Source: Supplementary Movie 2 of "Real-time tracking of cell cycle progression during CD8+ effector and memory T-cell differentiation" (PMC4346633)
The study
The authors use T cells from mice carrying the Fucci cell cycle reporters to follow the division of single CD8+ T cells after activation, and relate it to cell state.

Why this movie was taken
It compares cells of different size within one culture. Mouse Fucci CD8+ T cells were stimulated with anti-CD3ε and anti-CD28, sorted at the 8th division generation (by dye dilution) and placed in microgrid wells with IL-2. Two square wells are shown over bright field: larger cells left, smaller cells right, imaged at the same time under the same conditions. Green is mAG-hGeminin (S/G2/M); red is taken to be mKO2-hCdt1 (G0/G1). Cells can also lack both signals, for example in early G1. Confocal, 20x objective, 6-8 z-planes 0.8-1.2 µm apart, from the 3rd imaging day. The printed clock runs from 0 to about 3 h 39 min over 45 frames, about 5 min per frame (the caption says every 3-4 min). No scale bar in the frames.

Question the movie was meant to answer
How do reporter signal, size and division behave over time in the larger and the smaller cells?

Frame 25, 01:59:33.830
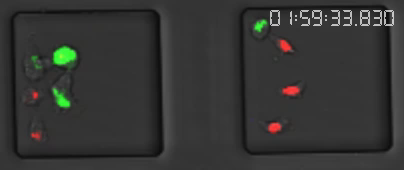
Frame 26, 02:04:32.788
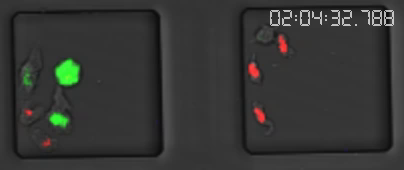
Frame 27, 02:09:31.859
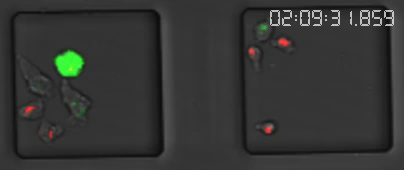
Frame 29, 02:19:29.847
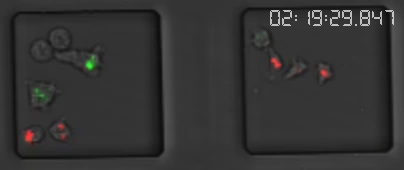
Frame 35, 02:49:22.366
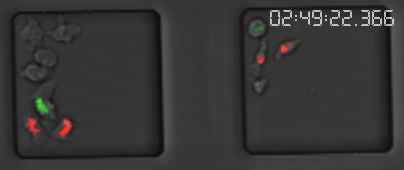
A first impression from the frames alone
A small cell divides at about the size at which large cells are born. Seen: the rounded small cell divides by 3:34. By eye, its sphere just before division (3:19-3:24) is no larger than the newborn daughters of the large cells (0:24, 2:19), and clearly smaller than the large mitotic spheres (2:14, 2:34). Its own daughters look about as small as the hCdt1-positive neighbours. Inference: cells of one division generation in one culture may divide at two different size set-points, instead of small cells simply waiting to reach a common division size. The small hCdt1-positive cells could then be ordinary G1 cells of a smaller lineage, not exited cells. Only one small division was seen, and area is a poor proxy for volume.

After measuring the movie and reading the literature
A small T cell divides at newborn size
In one culture of killer T cells, the one small cell seen to divide was about the size of a newborn large cell when it split, roughly a quarter to two fifths of the volume of the large cells dividing in the well beside it.

How large must a T cell be before it divides? First, what cannot be tested: these files hold one small division, its mother's birth was not filmed, and its daughters are not followed to another division. No set-point can be shown from them.

What can be seen is clear. Two wells of eighth-generation CD8 T cells are filmed together. In the small-cell well, one of one dividing cells is a sphere about 16.5 px across before it splits. Three of three measured mitoses in the large-cell well are 23-26 px. Whichever edge is used, the large mitoses hold 2.5-3.9 times the volume. Those three share a well and may be related.

Compared with large newborns (18-21.5 px by the main edge), the small mother is no larger. By one estimator it is smaller; by the other two it touches the smallest newborns. The first reader's wording, about newborn size, is therefore right, and a stronger one is not.

Could the cell simply be tall? Summed daughter volume is 0.92 of the mother for the small cell and 0.86-1.04 for the large ones. This favours near-spheres, though height was not measured. The event is a true division: one sphere becomes two, and Fig. 5a shows five cells in the well at 04:35.

The small cell also stayed round for about 50-55 minutes, against three to five frames in the mitoses that could be timed. It had looked nearly round earlier, so the start is uncertain, and one cell may simply be stressed.

Movie 1 gave three measurable mitoses, all large after scaling by well width. It supplies no second small division.

The finding contradicts one fixed division size for these two wells. It does not show two set-points. Published volumes show that in most mammalian cells tested, those born small divide smaller (PMC6095894); a slow-growing small cell would do the same. Nor does it say whether the red neighbours are slow G1 cells or cells that have left the cycle: by eye, none divides or turns green.

The source paper reports that slow cells are small and that sorted small cells proliferate less but not zero. Fig. 5a, made from this movie, shows the two spheres at 02:34 without comment. I found no size at division in the passages, Figs 4 and 5 and the supplement text I read. Nine searches found none for CD8 subsets, in openly licensed titles and abstracts only.

Verdict: a sound measurement on one cell, an instance of known weak size control, worth repeating with many small-sorted mitoses.

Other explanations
1) Two stable, inherited division-size set-points (first reader): about 0.15. Needs a bimodal distribution and cycling daughters; not testable. Against: daughters of late dividers did not divide again before imaging ended, and movie 1 gave 0 of 3 small mitoses.
2) Stressed or abnormal last division: about 0.15. For: round about 50-55 min, if the start is right. Against: two equal daughters, apparently still present about 1 h later in Fig. 5a (identity by position only).
3) Small cell taller than it looks, or focus/edge artefact: about 0.04. Volume balance favours near-spheres but is not a height measurement. Edge choice moves the ratio between 2.5 and 3.9 and never removes it.
4) Two cells separating rather than dividing: about 0.01 (single sphere for 11 frames, elongation, then two touching spheres).
The side claim that red neighbours are ordinary G1 cells of a small lineage: cannot tell. By eye none divides or turns green in 3 h 39 min, which fits slow G1 and exit equally.

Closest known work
Nearest: PMC6095894 (opened, passages): single-cell volumes in mammalian lines and primary human fibroblasts and keratinocytes; mitotic volume rises with birth volume (slope 0.7-1.2), adder or near-adder in most, including reanalysed L1210 lymphoblasts. Same: small-born cells divide smaller. Left as new: one primary CD8 T cell dividing at about newborn size of neighbours of the same division generation.
PMC4346633 (source, opened): small cells are slow but can divide; no division size found.
PMC6949285 (opened, keyword passages): central-memory precursors have longer G1; passages on size returned no cell-size measurement.
PMC5121331, PMC12974516, PMC6534395 (abstracts only): inherited T-cell division number; leukaemia-cell mass growth; growth in mitosis. None addresses CD8 subset division size in its abstract.

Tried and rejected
Claim that the small mother is clearly below newborn size: dropped, since two of three estimators touch the smallest newborns. Claim that small cells have longer mitosis: dropped to one uncertain timing. Growth before rounding: best-fit circle 14-17.5 px throughout, but the cell is polarised, so no growth claim. Automated round-cell search in movie 1: mostly edges or debris; a check returned nothing. A small round object in well r1c2 of movie 1 did not divide in the frames viewed and was not counted. Green flicker in the small sphere (absent in frames 36, 37, 41, 42) is probably display threshold or focus and was not used to stage mitosis.

